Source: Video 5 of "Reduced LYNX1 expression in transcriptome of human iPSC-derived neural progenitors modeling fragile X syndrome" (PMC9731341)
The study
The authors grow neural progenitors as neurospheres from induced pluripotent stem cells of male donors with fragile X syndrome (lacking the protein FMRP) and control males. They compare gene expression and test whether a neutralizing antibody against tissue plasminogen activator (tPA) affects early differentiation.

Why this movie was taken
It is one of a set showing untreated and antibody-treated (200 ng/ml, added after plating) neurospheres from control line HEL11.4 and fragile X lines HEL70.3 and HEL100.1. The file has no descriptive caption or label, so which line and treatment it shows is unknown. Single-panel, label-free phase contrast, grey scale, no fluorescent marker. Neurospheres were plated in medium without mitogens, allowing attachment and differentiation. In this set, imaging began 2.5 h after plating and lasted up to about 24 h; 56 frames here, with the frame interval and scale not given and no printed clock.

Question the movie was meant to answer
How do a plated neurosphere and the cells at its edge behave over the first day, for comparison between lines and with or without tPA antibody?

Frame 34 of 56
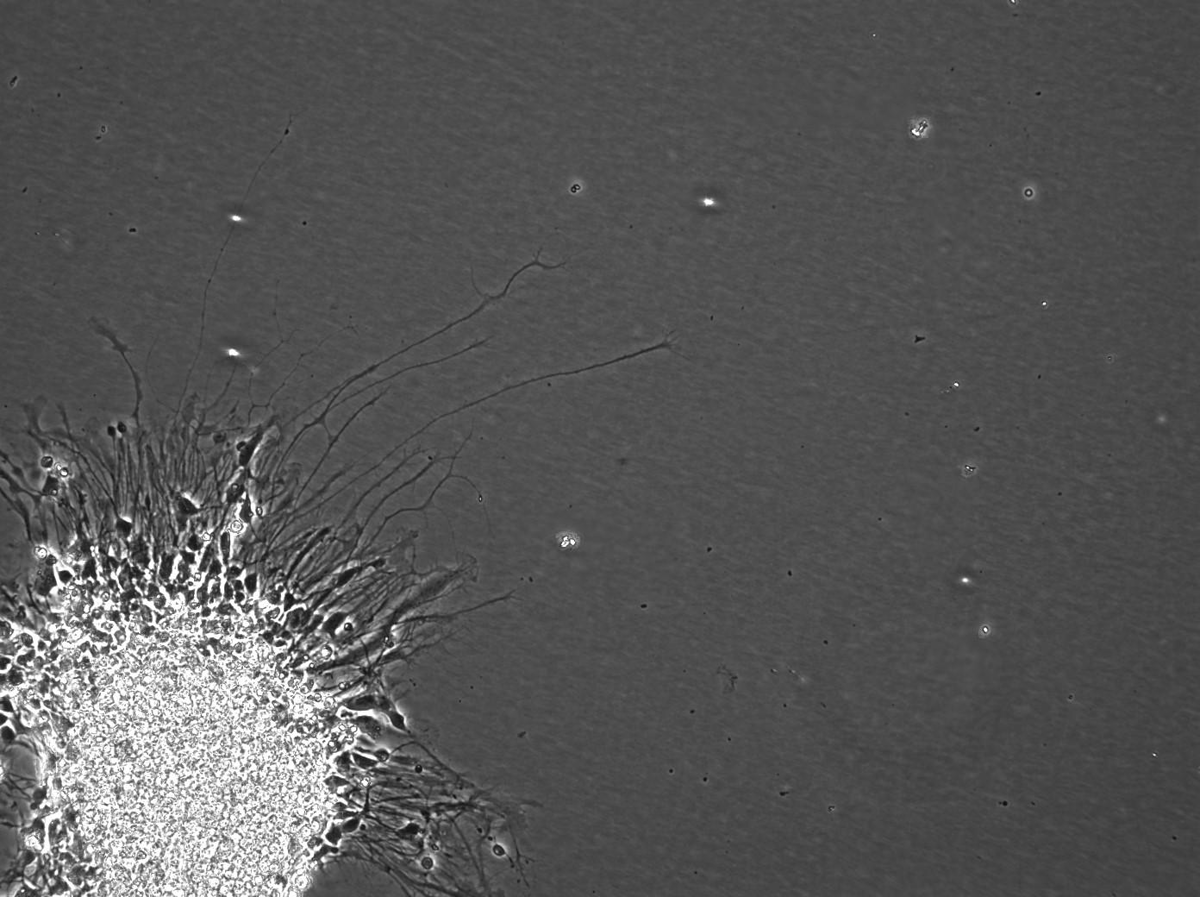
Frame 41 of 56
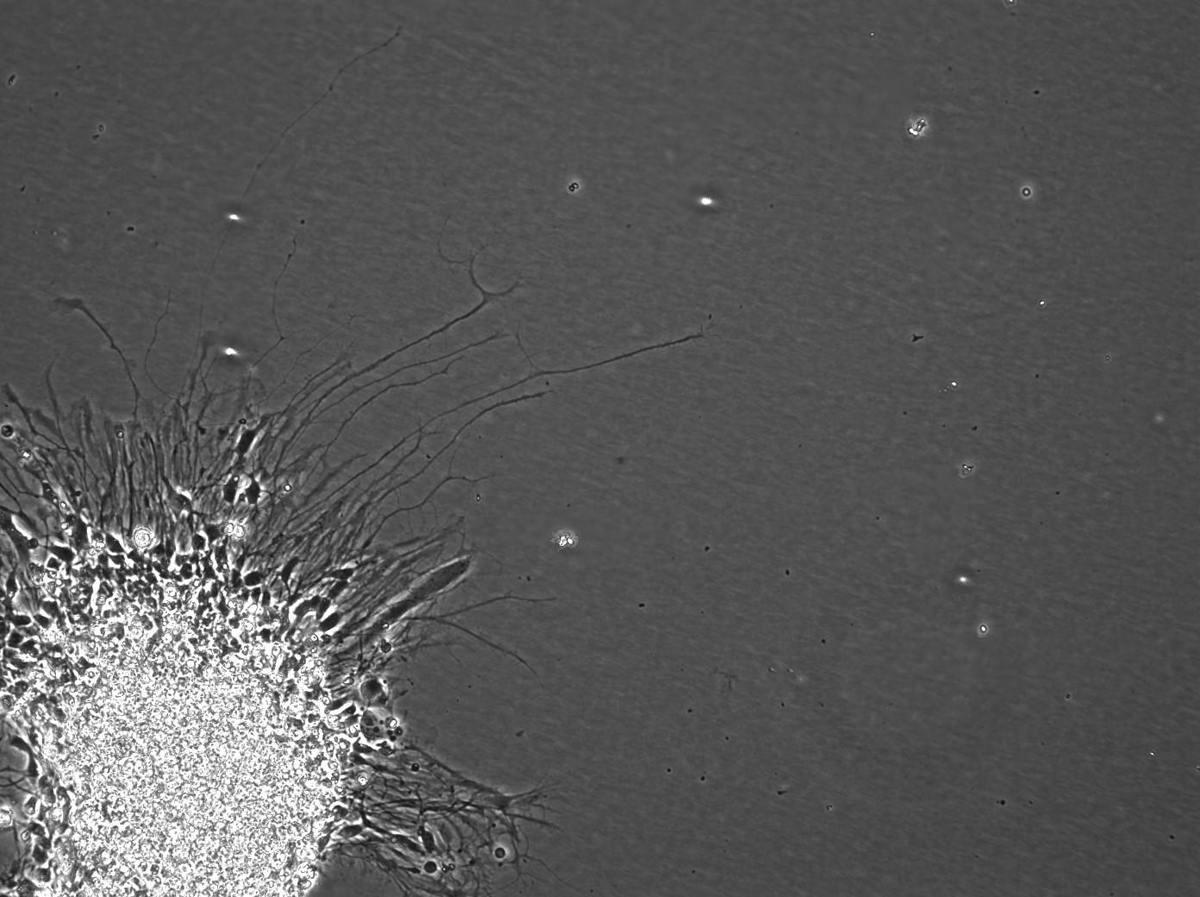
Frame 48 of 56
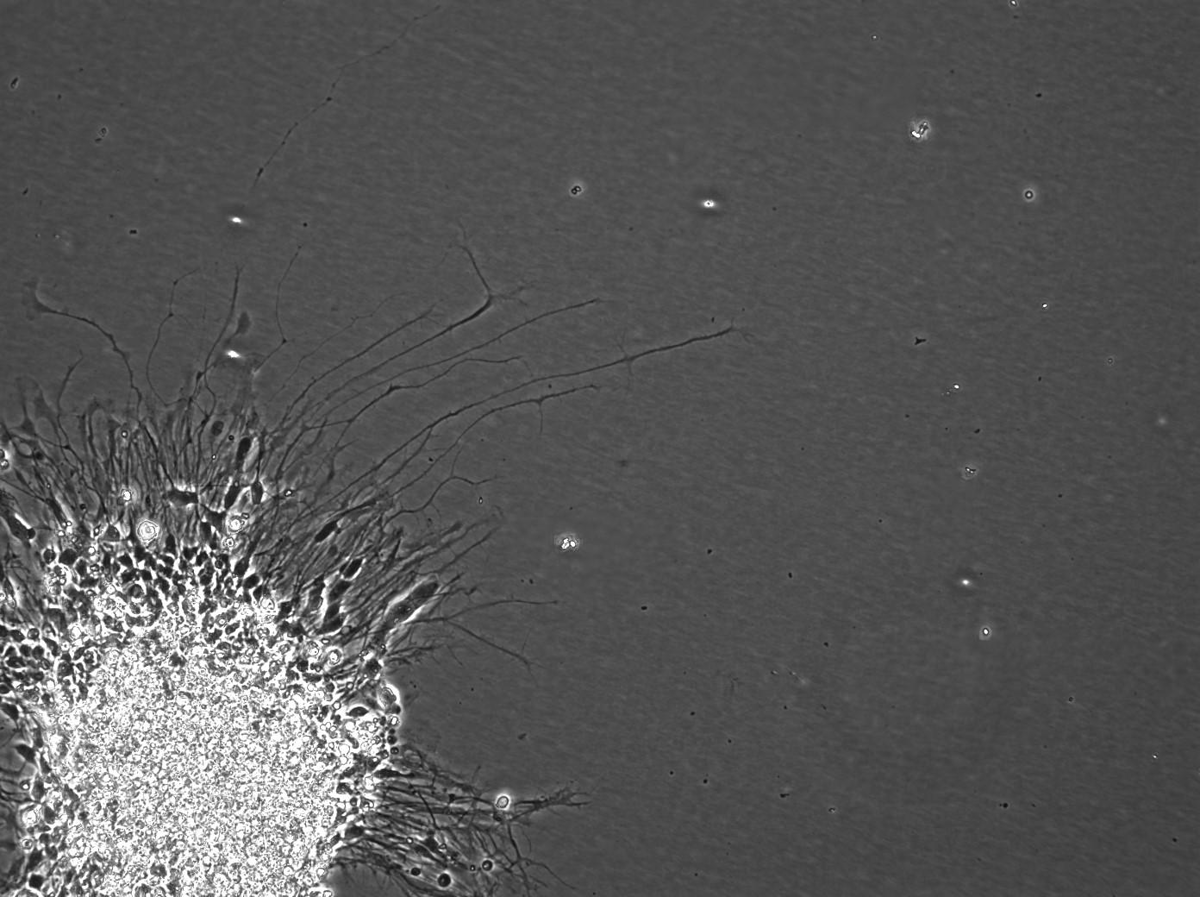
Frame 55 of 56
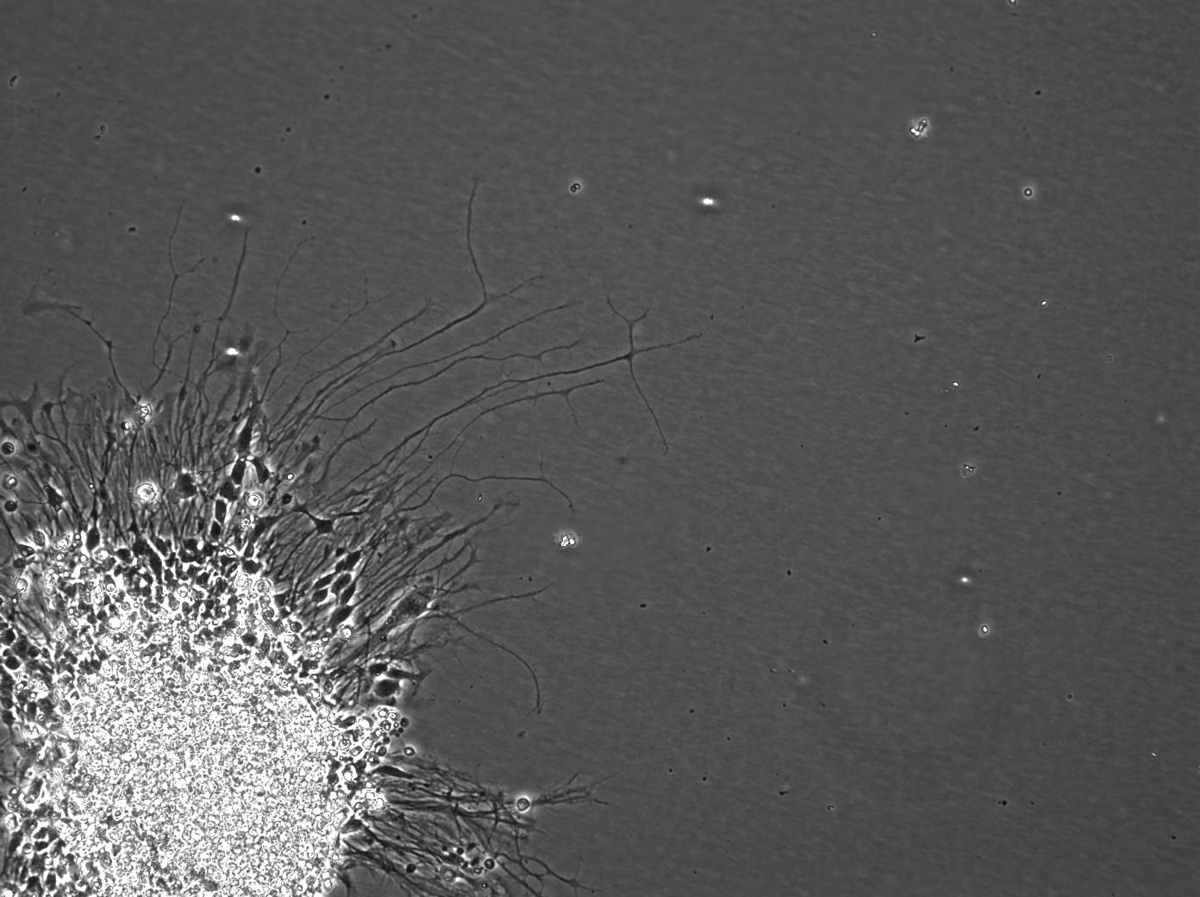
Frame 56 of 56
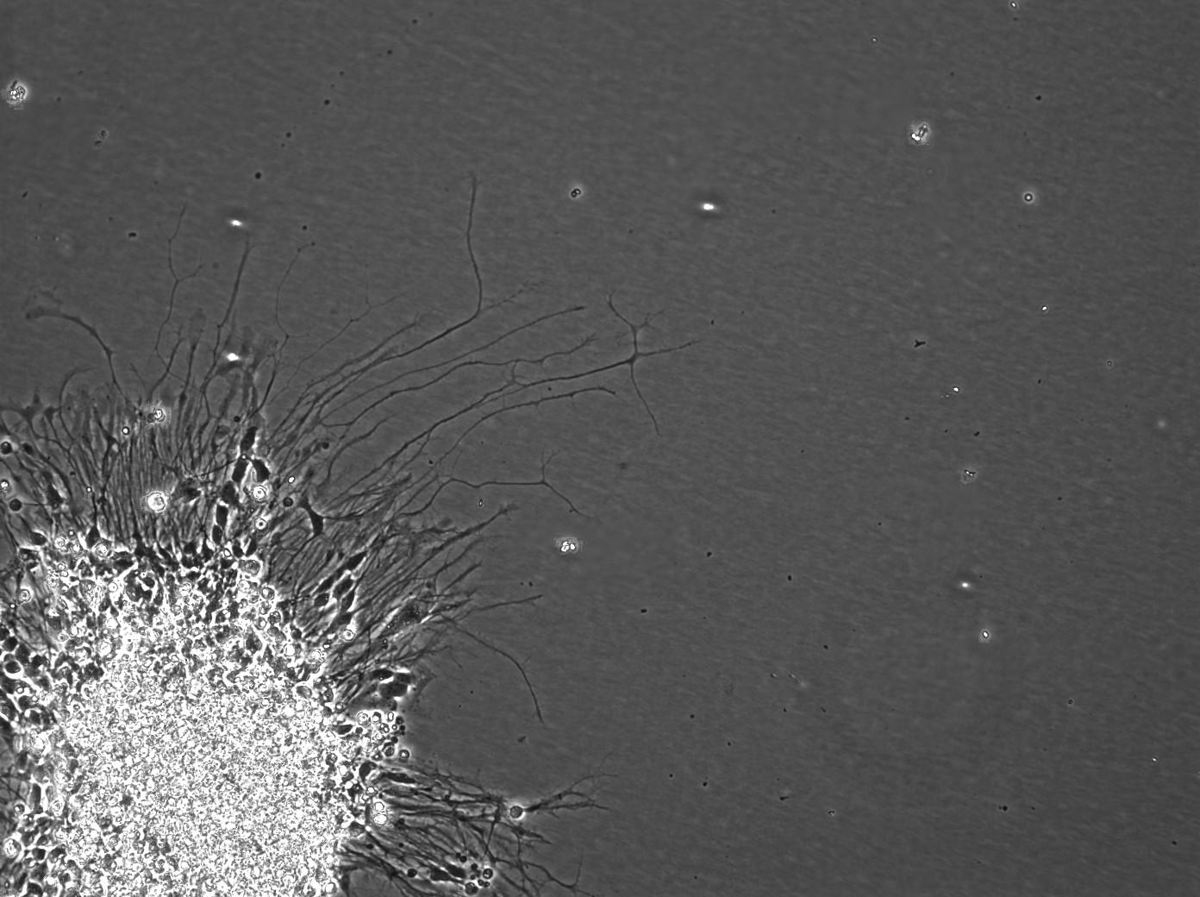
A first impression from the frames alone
A leading process changes from tip advance to steep side branches growing both ways from nearly one place. Seen: after long, nearly straight advance, twigs appear on the shaft around frame 49. By frame 51 they form a cross, with branches steeply angled to the shaft on opposite sides, while the distal tip withdraws; one branch later shortens. Known: paused growth cones can leave sites of later interstitial branching. Inference: a local patch of microtubule and actin reorganisation, or a substrate contact there, may launch both branches. The order of stall and branching is unresolved.

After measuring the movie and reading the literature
Neurite sprouts opposite side branches, then shortens
One long thin process growing from a cluster of human neural progenitors put out two side branches in opposite directions from one spot well behind its tip, and over the next frames the old tip shrank back while the new branches grew.

In one process of this movie, two branches grew out in opposite directions from one point on the shaft, and the old tip then shortened. The two-sided form was found in 1 process across six movies, in the regions inspected. What caused it could not be tested: there are no cytoskeletal markers, no view of the coating and the frames are far apart.

After alignment on static debris, the third long process extends until frames 46-49, when its tip sits at about 350-369 px along the traced shaft. At frame 48 fine filopodia are visible on both sides about 130 px behind the tip. The lower side rises above baseline numerically at frame 48, the upper only at frame 51. In the three frames where both are strong (51-53), their bases lie 0-1 px apart along the shaft. The lower arm reaches about 115 px at frame 55 and reads 89 px at frame 56; the upper forks. From frame 50 the tip withdraws to 297 px and the distal shaft thins. No fibre crosses there beforehand.

Visible branching therefore precedes sustained withdrawal. Whether it precedes the stall is unresolved: the tip is flat from frame 46, and the frame-47 maximum is a single reading.

The pause-site proposal is not supported in its strict form. The tip crossed the spot in frames 27-28 at about 15 px per frame and slowed clearly 40-50 px further on. Against this, it halted for one frame 22-25 px before the spot, and the spot lay in the neck of the slowed growth cone. No particle is visible at the node, but a blurred spot lies near the upper fork and a neighbouring growth cone is near the lower twig at frame 48.

Related events are common and have mixed outcomes. Process 1 branches behind its tip and the new arm takes over. The third process itself made an earlier branch (frames 35-42) that was lost while the tip advanced. Video 4 shows a switch that reversed, Video 6 a probable switch, Video 3 forks that keep both arms. Thus no rule links branch survival to tip failure.

The source paper measures only longest-process length and sphere size; branching is not reported. By inference, longest-process length misses growth moved into branches. The nearest opened paper, PMC8714070, already describes filopodial collaterals and their collapse in 24 h phase-contrast movies; growth trade-offs are described in PMC3240471. What is left is a clear single example with an opposed pair: ordinary collateral branching, with no line or antibody effect to be inferred.

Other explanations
1. Crossing by another process: under 3%. Both arms grow outward and no crossing fibre precedes them.
2. Branch site = earlier growth-cone halt: strict form about 10%. Clear halt 40-50 px beyond the node; one-frame halt 22-25 px before it. A looser form, a site left in the neck of the slowing growth cone: about 30%, compatible with the best reading, untested.
3. Substrate trigger: about 10-15%. No particle visible at the node in the median of frames 1-12, but a blurred spot about 30 px away near (635,328) lies by the upper fork, and a dark particle lies about 10 px from the earlier lost branch. The coating itself is invisible.
4. Contact with neighbouring growth cones: about 15%. At f48 the lower neighbour's tip (about 612,385) is close to the lower twig, and the lower side is the first to rise above baseline numerically; upper-neighbour contact is seen only at f52. Does not explain the upper filopodia seen at f48.
5. Growth-cone-like wave stopping at the site: about 10%. No travelling swelling in the kymograph, but the frames are probably too far apart.
6. Imaging artefact: excluded for drift and repeated frames.
7. Fragile X or antibody effect: not testable; one event, unlabelled movie.
Shares overlap: 2 (loose form), 3, 4 and 5 are possible triggers of the same collateral branching.

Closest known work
NEAREST OPENED: PMC8714070 (passages): mouse hippocampal neurons, 24 h phase contrast at 10-min intervals; separates branches by growth-cone splitting from collaterals born as filopodia, lamellipodia or both, and measures collapse. Same: collateral birth from shaft filopodia, some branches lost. Left over here: human progenitor process, two opposed branches at one point, and subsequent shortening of the parent tip, seen once.
PMC3549987 (passages): live zebrafish motor axons; collaterals form on the distal shaft after the growth cone has moved on. Differs: in vivo, stable branches.
PMC3240471 (opened): modelling abstract; rapid growth of one branch often accompanied by retraction of nearby ones, explained by tubulin competition. Differs: a model.
PMC4801415 (abstract only): branch birth and death dynamics.
PMC7642122 (abstract only): leading-process branching in migrating interneurons.
PMC5741660 (abstract only): actin waves with transient growth-cone retraction.
Classic pause-site and retraction-linked branching papers were not retrieved; known from memory only, so not used as a test.

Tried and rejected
Crossing process: rejected from registered close-ups. Strict pause-site origin: not supported by the tip track, with a brief halt 22-25 px short of the node noted against this. Visible particle at the node: none. First tip tracker failed at shaft gaps, replaced by background subtraction. Branch tracer missed the upper filopodia before f51 (its readings there are not used) and followed a different fork at f55. Claim that tip withdrawal began in the same interval as branching: withdrawn, since the f47 peak is a single frame. Claim that branch survival depends on tip failure: dropped, counter-cases in Videos 3 and 4. Comparison between lines or treatments: abandoned; movies unlabelled, one each.

